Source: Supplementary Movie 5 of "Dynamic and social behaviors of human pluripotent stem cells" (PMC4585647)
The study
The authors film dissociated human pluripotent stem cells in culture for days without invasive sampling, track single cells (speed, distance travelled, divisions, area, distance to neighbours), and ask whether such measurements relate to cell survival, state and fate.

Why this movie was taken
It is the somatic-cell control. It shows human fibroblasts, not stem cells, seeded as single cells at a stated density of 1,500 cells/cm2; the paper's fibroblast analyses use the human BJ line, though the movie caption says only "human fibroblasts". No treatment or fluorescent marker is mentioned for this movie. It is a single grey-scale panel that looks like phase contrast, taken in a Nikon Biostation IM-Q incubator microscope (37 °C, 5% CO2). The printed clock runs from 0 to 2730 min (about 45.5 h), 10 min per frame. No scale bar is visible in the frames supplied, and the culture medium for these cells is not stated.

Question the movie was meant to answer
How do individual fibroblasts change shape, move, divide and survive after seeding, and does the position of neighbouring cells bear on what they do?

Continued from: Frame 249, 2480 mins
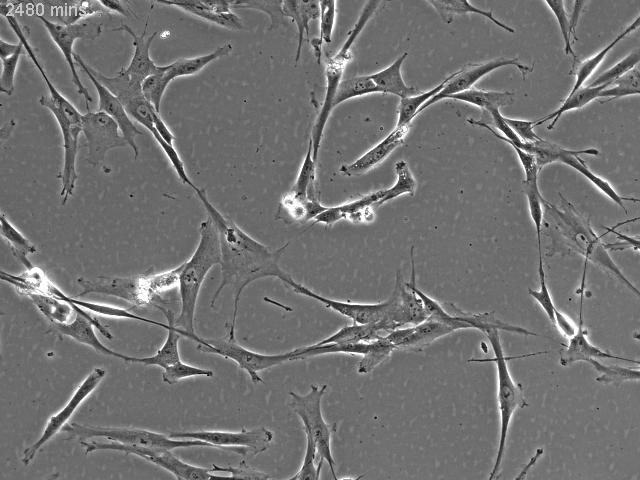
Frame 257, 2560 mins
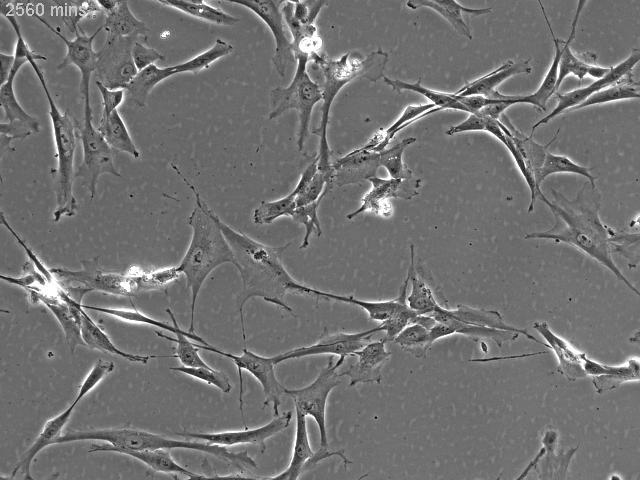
Rounding cells let go of their neighbours, and the linked fibroblasts redistribute tension. The lower-right spindle shortens after 2490 min, is a refractile oval at 2510 min and a smooth sphere at 2530 to 2540 min on a lower thread. Between 2540 and 2560 min it leaves the field, probably reeled out by that tether, so mitosis or recoil cannot be told apart. The right-hand column loses its thread to the flat cell by 2520 min and draws into the clump below, just as a long process from the central group reaches it.

The two-lobed sphere on the vertical chain is replaced by small spreading cells from 2510 min, supporting division, though overlap prevents counting daughters. In the left group, the cell that rounded at 2480 min is two small bodies at 2500 min and flat by 2520 min, so it too probably divided. A smooth sphere at upper right touches a recoiled neighbour at 2530 min, and both spread by 2560 min with no clear extra cell.

The broad flat cell loses its upper-left link by 2510 min, then extends a new process upward. A lower-central cell advances to join the group above, so contacts also re-form.

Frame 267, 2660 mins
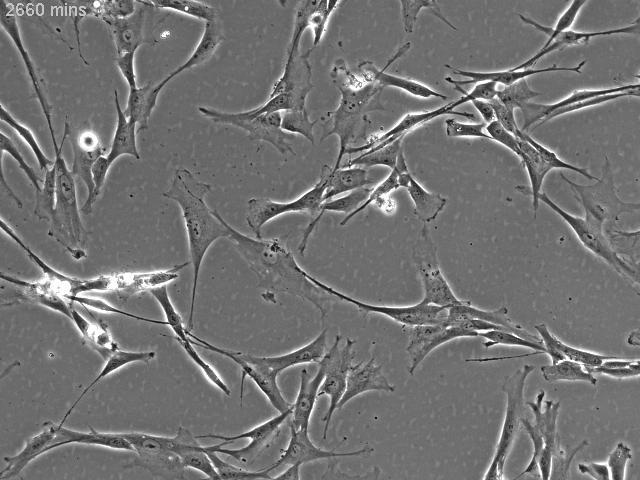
The fibroblasts again pair sudden adhesion loss with renewed spreading, and two may be entering or completing mitosis. In the upper-left group, a cell thickens into a refractile arch between neighbours at 2640 min and is a smooth sphere at 2650 to 2660 min. Mitotic rounding is plausible, but recoil after losing an anchor would look alike, and no cleavage is visible. In the left group, a member rounds by 2650 min and looks cleft at 2660 min, with a spread neighbour touching it.

The vertical chain parts from the cluster below between 2610 and 2630 min. Its lower cell first draws into a kite shape on thin strands, then spreads sideways by 2660 min with a long new arm, probably because freed tension lets protrusion start at other edges.

The broad flat cell loses the left group's arm by about 2630 min while a lamella fans out along its thin upper process, building on that earlier probe. The lower-left spindle moves up on a lengthening tail to reach the left group by about 2640 min. The right-hand clump flattens into aligned spindles, so its compaction was reversible.

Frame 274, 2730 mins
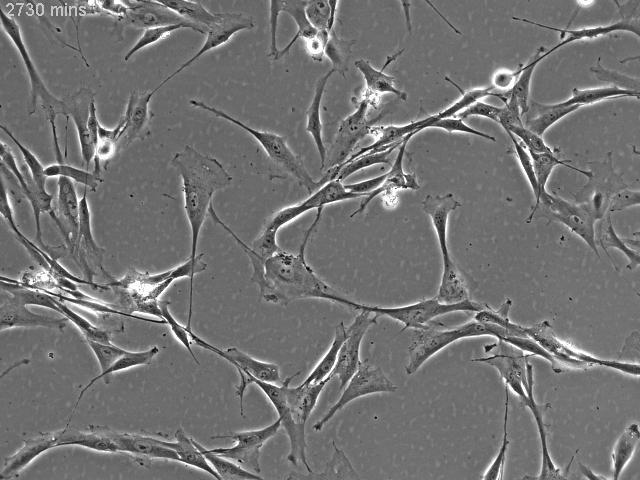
Mitosis is now the best reading of the upper-left sphere: it is two-lobed by 2680 min, and flattened cells occupy its place by 2700 min. In the left group, the cleft cell becomes two bodies side by side by 2680 min, so it probably divided too. Contact with spread neighbours probably gave these daughters quick footholds, though overlap hides their identities. Division and traction loss therefore continue together to the last frame. Spheres appear beside the upper-left site, on the upper vertical chain and at upper right in the last 10 to 20 min. Each could be mitotic rounding or recoil, and the movie ends before daughters could tell.

The sideways-spread lower part of the vertical chain resolves into two separate cells by about 2700 min, one of which meets the central cluster by 2730 min. That cluster also sends a cell down to the broad flat cell. The upright cell below briefly joins the cluster near 2680 min, loses it by 2700 min, then fans a lamella at its freed end. Released tension probably lets protrusion resume. Position thus shapes contact and guidance, but is not needed for division.

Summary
Fibroblasts turn adhesion into shape and movement: integrin contacts presumably let actin push out lamellae while myosin pulls the body forward and frees the rear. At 0 min most cells are round, with a few spread discs. Attachment is staggered. Some cells polarise by 80 min, many late attachers flatten by 270 min, and others wait until about 530 min. By 880 min the population is mostly elongated, crawling cells that join and leave chains and clusters.

No division was found before about 930 min. From then on, at least ten cells pass from smooth sphere to two lobes to two daughters (for example cleaving at 970, 1090, 1330, 1690, 1990, 2070 and 2370 min), and about ten more probably do so, though overlap or the field edge hides some daughters. In between, other cells lose an anchor, recoil and re-spread without dividing. By 2730 min the field holds a loose network of aligned bundles, and some spheres remain unresolved.

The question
The movie answers partly. It shows clearly how shape and movement change: round at 0 min, elongated and mobile by 880 min, networked by 2730 min. It shows that spreading and division do not require touching neighbours, as in the isolated cells of 490 to 530 min and 2040 to 2210 min; cells also divide while tethered or inside groups. Neighbours do bear on position and shape: cells elongate along neighbours' edges (1460 to 1580, 2240 to 2280 min) and are reeled in by tethers (1940 to 1950 min). Survival is only glimpsed: one cell rounds and shrinks at 1040 to 1150 min and probably dies, but no marker confirms it. Whether proximity changes division rate or survival is not answered, because identities are lost in clusters and cells leave the field.

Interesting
First, rounding has two outcomes that look alike at a glance. Smooth, bright-rimmed spheres, often on threads, usually cleave after about 20 to 30 min, whereas compact, ruffled or irregular cells re-spread singly (1630 to 1720, 1830 to 1890 min). The rule is not strict: the 870 to 880 min sphere re-extended as one cell. In other cells, partial adhesion loss rounds interphase cells by a path that superficially resembles mitotic rounding (PMC10165398). A chromatin reporter with labelled paxillin would separate them.

Second, daughters with neighbours or threads usually spread within about 20 to 60 min, while isolated daughters seem unstable: the free pair was flat 40 min after cleavage, compact again by 1230 min and spread only from about 1450 min, and the upper-right pair needed about 140 min. Retraction fibres can guide daughters in other cells (PMC7614879). With two isolated pairs this is a suggestion; tracking divisions on micropatterns, with and without neighbours, would test it.

Third, cells losing a contact often fan out a lamella near the freed end (2120, 2660, 2700 to 2730 min). Released tension or loss of contact inhibition could permit protrusion. I am moderately sure of the pattern, not the cause. Laser-cutting single tethers while imaging Rac activity would test it.

